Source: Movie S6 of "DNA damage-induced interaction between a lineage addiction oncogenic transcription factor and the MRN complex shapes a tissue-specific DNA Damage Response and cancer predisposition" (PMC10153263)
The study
The authors ask whether MITF, a transcription factor of melanocytes and melanoma cells, has a role in the DNA damage response beyond regulating genes. Among other tests, they damage DNA in a small region of the nucleus of living cells with a laser and follow tagged proteins by confocal microscopy.

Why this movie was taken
It is part of a set testing whether inhibitors of DNA damage response enzymes alter how MITF behaves after damage. Human 501mel melanoma cells stably express GFP-MITF (green, shows where wild-type MITF is). Two panels, one nucleus each: left, DMSO (control); right, olaparib, a PARP inhibitor (10 µM for 24 h before irradiation). Cells were pre-sensitised with Hoechst, then irradiated with a 750 nm near-infrared laser (laser microirradiation, LMI) along a line; no mark for the line is visible in the frames supplied. The printed clock, read as min:s relative to LMI, runs from -00:15 to 01:00 over 16 frames, about 5 s apart if evenly spaced. No scale bar.

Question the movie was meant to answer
How is GFP-MITF distributed in the nucleus before and after laser damage, and does this differ between control and olaparib-treated cells?

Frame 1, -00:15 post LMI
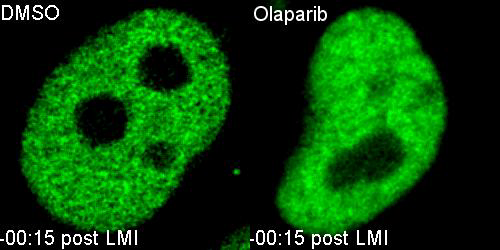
GFP-MITF is in its undamaged, resting state in both melanoma nuclei, spread through the nucleoplasm with little signal in the surrounding cytoplasm. MITF is a basic helix-loop-helix leucine zipper factor that binds E-box and M-box DNA as a dimer. Single-molecule tracking in the same 501mel line found about 44% of MITF immobile and the rest diffusing, with bound molecules staying unusually long, about 46 s on average (PMC10539308). So more than half of the pool could reach a new site within seconds, while the bound part would exchange over a minute or more.

The control nucleus excludes MITF from two large, rounded compartments and partly from a smaller one, almost certainly nucleoli, where RNA polymerase I territory and dense ribonucleoprotein leave little place for it. The olaparib nucleus has one large elongated nucleolus that keeps some signal, possibly nucleoplasm above or below the optical section. Neither nucleus shows a stripe or focus of MITF, so 24 h of PARP inhibition has not visibly gathered it into foci. Differences in nuclear shape and nucleolar number may be ordinary cell-to-cell variation; the fine grain is partly detector noise.

The laser will soon break Hoechst-sensitised DNA along a line. In other cells, PARP1 reaches such breaks within seconds and builds poly(ADP-ribose), which recruits repair factors and loosens chromatin. Olaparib blocks that synthesis, so the comparison asks whether MITF's response, if any, depends on it.

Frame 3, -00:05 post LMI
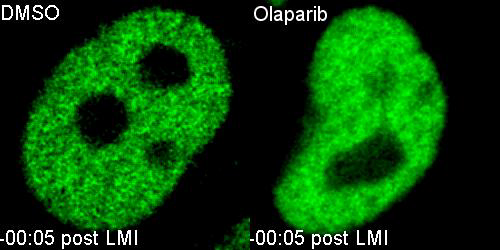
GFP-MITF stays at its pre-damage steady state in both melanoma nuclei: over these 10 s it remains spread through the nucleoplasm, stays out of the control cell's two large nucleoli and is reduced in the olaparib cell's elongated one, and forms no stripe or focus. The fine grain reshuffles from frame to frame while the broader distribution holds, which fits detector noise over a probably mobile pool, though these frames cannot measure MITF's exchange on chromatin. The slight changes in nucleolar outline are most likely small nuclear or focal movements, not remodelling.

Neither nucleus dims noticeably, so imaging is bleaching little GFP, and exciting GFP in Hoechst-loaded nuclei has not itself visibly redistributed MITF. That gives each cell a stable baseline: a local gain or loss along a line after irradiation, if larger than this flicker, could be attributed to the laser.

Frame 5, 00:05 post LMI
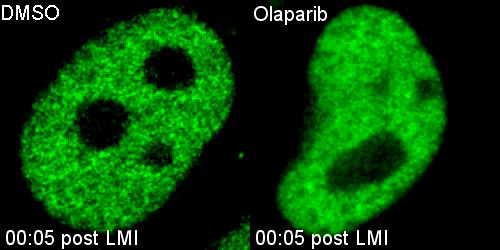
GFP-MITF shows the first possible sign of recruitment in the control nucleus about 5 s after irradiation. Two faint parallel bands appear, one between the two large nucleoli and one beyond the central nucleolus, grazing the smallest. Each is only 9-14% above the neighbouring nucleoplasm relative to before damage, at the limit of the flicker, and neither was present at 00:00. Their straight, parallel course is what a laser path would produce, so early MITF binding at breaks is possible but needs to persist. The olaparib nucleus has no comparable band. In other cells PARP1 is already at breaks by this time, so poly(ADP-ribose) is probably forming in the control and blocked by olaparib, though nothing here reports it.

No bleached stripe is evident, so the laser either spared the GFP or unbleached MITF diffused back in within seconds. In the olaparib nucleus, the small MITF-poor spot near the edge darkens sharply, from about half of the nuclear signal to about a third. It may be a small nucleolus coming into focus; a laser effect cannot be excluded.

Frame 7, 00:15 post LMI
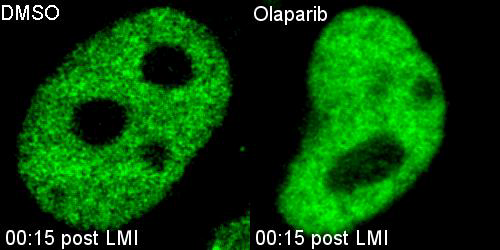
GFP-MITF is gathering along two straight, parallel lines in the control nucleus by 15 s after irradiation. The line beyond the central nucleolus, grazing the smallest, is now about 20% above its flanks and visible as a broad bright band; the one between the two large nucleoli holds at about 12-14%. Both have kept their place since 00:05, so they are neither grain nor drift. Signal within the lines rises while nucleoplasm beyond them dims slightly, which fits MITF moving onto damaged chromatin from a diffusing pool. Most MITF stays unbound to the lines, so the response is rapid but partial. Whether MITF binds DNA, a repair protein or poly(ADP-ribose) there is not reported.

The olaparib nucleus has no clear line through its nucleoplasm, at most 3-4% above the flanks. A few faint MITF specks appear in a row inside its elongated nucleolus, too weak yet to interpret. Its break level is unknown, so the early difference between the cells cannot be assigned to PARP inhibition. The slight shifts of the control nucleus and its nucleoli look like small movement or focus changes.

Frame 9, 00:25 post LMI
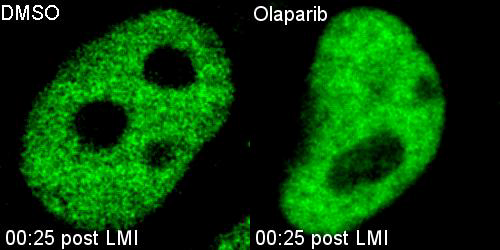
GFP-MITF stays enriched along both lines in the control nucleus at 25 s, each about 14-20% above its flanks through this interval. The lines cross the nucleoplasm in straight, parallel courses and remain in place while the grain reshuffles, as expected if damaged chromatin is holding MITF. The central nucleolus has lost a little of its MITF-free area on the side facing one line, perhaps because MITF fills that margin or the nucleolus has moved slightly.

The olaparib nucleus gives its first hint of a response. A faint line, about 9% above its flanks in the latest frame, crosses the broad lobe of the nucleus near the level of the MITF-poor spots, and the row of specks inside the elongated nucleolus is now about 50% brighter than the nucleolar interior beside it. The row runs parallel to the faint line, so both may mark laser paths. This response is weaker and later than in the control, which fits a contribution of poly(ADP-ribose) to early recruitment, but differences in damage or focus between two cells could do the same. Softening of the nucleus's concave flank is more likely tilt or focal movement.

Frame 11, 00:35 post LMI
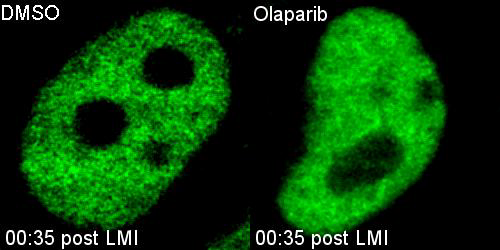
GFP-MITF remains enriched along both lines in the control nucleus at 35 s, about 12-23% above the flanks through this interval, so its accumulation is lasting. In other cells, loosening of laser-damaged chromatin has a time constant of roughly 30 s and is restrained by a PARP inhibitor (PMC12913851), so MITF arrives while chromatin is probably still opening. More accessible DNA could help hold it, though the frames do not show chromatin.

The olaparib nucleus is now building a line of its own: the band across its broad lobe reaches about 13% above the flanks. The central MITF-poor spot, which lies on this path, is gradually filling, and the row of specks through the elongated nucleolus persists. MITF therefore appears able to reach damage with PARP inhibited, more slowly in this cell. The fine thread beside the nucleolus is clear only in this frame and does not follow the band, so it is not evidence of recruitment.

The control nucleus has drawn in, with its outlined area about 5% below baseline, through shape change, shrinkage or focus. The sharper concave flank of the olaparib nucleus fits small tilt or focal movement.

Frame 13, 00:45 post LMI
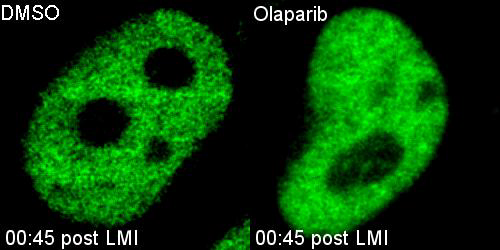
GFP-MITF is now enriched along lines in both nuclei. In the control, the band between the two large nucleoli strengthens to about 21% above its flanks, while the one grazing the smallest nucleolus eases to about 15%. In the olaparib nucleus, the band across the broad lobe climbs to about 17%, so the two cells now hold similar relative amounts of MITF at damage. A PARP inhibitor has therefore not prevented late accumulation in this cell, assuming olaparib did block poly(ADP-ribose) synthesis. MITF could be held by repair proteins or by DNA, but neither is shown.

The specks inside the olaparib cell's elongated nucleolus form a row parallel to the band, and stay brighter than the nucleolar interior beside them. They probably mark a second laser path through nucleolar chromatin, with MITF held where it is usually scarce; tilt alone would not readily arrange them in a line. The thread beside the nucleolus has faded, as expected of a passing fluctuation.

The control nucleus's outlined area is about 8% below baseline, and its smallest nucleolus has shrunk in outline. True compaction and a change of focal plane remain open.

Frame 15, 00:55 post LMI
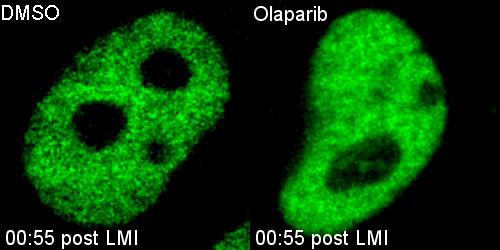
GFP-MITF holds its line enrichment in both nuclei at 55 s. The control's two bands stand about 13-24% above their flanks through this interval, and the olaparib cell's single nucleoplasmic band about 14-18%. Because each band is straight and keeps its place, uneven chromatin or a focal change is a poor explanation; MITF retained on damaged chromatin fits better. The bands look ragged because the enrichment is small beside the noise, and nucleoplasm away from the control's lines is about 20% dimmer than before damage, from bleaching, movement of free MITF to the lines, or both.

In the olaparib nucleus the row of specks through the elongated nucleolus persists, parallel to the band, and the central MITF-poor spot on the band has almost filled. MITF recruitment along a path through the nucleolus is therefore likely, although no break marker confirms it.

The control's central nucleolus becomes more angular, and the nuclear outline is about 11% smaller than before damage. A shallow notch appears beside the MITF-poor spot at the olaparib nucleus's edge. Slight deformation, shrinkage or movement through focus could explain these changes.

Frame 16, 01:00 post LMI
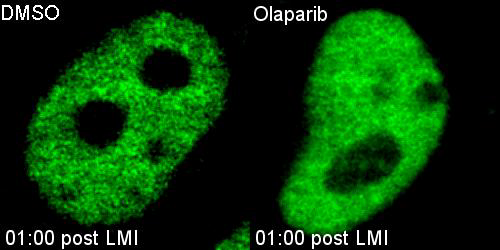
GFP-MITF ends the minute partly redistributed: most still fills the nucleoplasm, but a small extra share sits along straight lines in both nuclei. In the control, both bands remain, about 16-19% above their flanks. They look patchy in a single frame, yet the patches follow the same two paths, so retention continues. The olaparib nucleus's band across the broad lobe is at its strongest, about 21%, and its central MITF-poor spot is nearly filled. The specks in the elongated nucleolus blur but still lie in a brighter row, consistent with MITF held along a second path there.

MITF thus reaches laser damage with or without PARP inhibition. The control responded within about 5-15 s and the olaparib cell's nucleoplasm only after about 25-35 s, so poly(ADP-ribose) may speed early recruitment without being needed for late accumulation. One cell per condition, no break marker and possibly unequal damage leave that unresolved.

The control nucleus's outline is about 13% smaller than before damage, with MITF-poor patches near one end, while the olaparib nucleus has changed by only about 4%. Compaction or movement through focus could each account for this.

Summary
MITF is a DNA-binding transcription factor that occupies the nucleoplasm of both melanoma nuclei and is depleted from nucleoli. In 501mel cells a large fraction is immobile and binds for unusually long times, while the rest diffuses (PMC10539308). Laser breaks normally activate PARP1 within seconds; olaparib blocks the resulting poly(ADP-ribose). This movie reports neither.

Before irradiation (-00:15 to -00:05), GFP-MITF was spread in both cells without a stripe. In the control, two faint parallel lines of MITF appeared at about 00:05, at the limit of the flicker, and were clearer by 00:15. They stayed to 01:00, mostly 12-24% above the neighbouring nucleoplasm. One runs between the two large nucleoli; the other grazes the smallest. In the olaparib cell, a line across the broad lobe emerged at 00:25-00:35 and reached about 21% by 01:00. A parallel row of specks through the elongated nucleolus emerged from about 00:15. The lines are straight and stay in place, as a laser path would make them; other nuclei in this study also form straight lines of MITF after irradiation.

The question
Before damage, MITF is nucleoplasmic and depleted from nucleoli in both cells. After damage, most stays there, but a modest share gathers along lines in both. The cells differ mainly in timing: the control responds within about 5-15 s, the olaparib nucleoplasm roughly 20 s later, and by 00:45 the enrichment is similar. PARP activity may therefore speed early recruitment without being essential for accumulation over a minute. By contrast, olaparib abolishes recruitment of another DNA-binding factor, CTCF, in U2OS cells (PMC5337984). One cell per condition, an unmarked path, unknown damage levels and no measure of poly(ADP-ribose) mean the delay cannot be assigned to olaparib. Aligned line profiles from many cells, with a break marker, would settle it.

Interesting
First, MITF specks form a row inside the olaparib nucleus's elongated nucleolus, parallel to the nucleoplasmic line. MITF may be drawn to breaks in nucleolar chromatin, where it is normally scarce. Confidence that the row is real is moderate to high; that it marks damage, moderate. Test with a nucleolar marker, a break marker and z-stacks.

Second, the control nucleus's outline shrinks by about 13% by 01:00, beginning around 00:20-00:30, and its smallest nucleolus shrinks too. The olaparib nucleus changes by only about 4%, and other irradiated nuclei in the study do not shrink consistently. It could be compaction, volume loss or movement out of focus. Confidence in the outline change is high; that damage caused it, low. Test with three-dimensional volumes and mock irradiation.

Third, an MITF-poor spot near the olaparib nucleus's edge darkens abruptly by 00:05, from about half of the nuclear signal to a third, and then stays dark. A second spot, on the path of the line, fills instead. The first may be a small nucleolus or envelope fold entering focus, or a change caused by the laser. Confidence in the darkening is high, in its cause low. Test with lamin, nucleolar and heterochromatin markers.

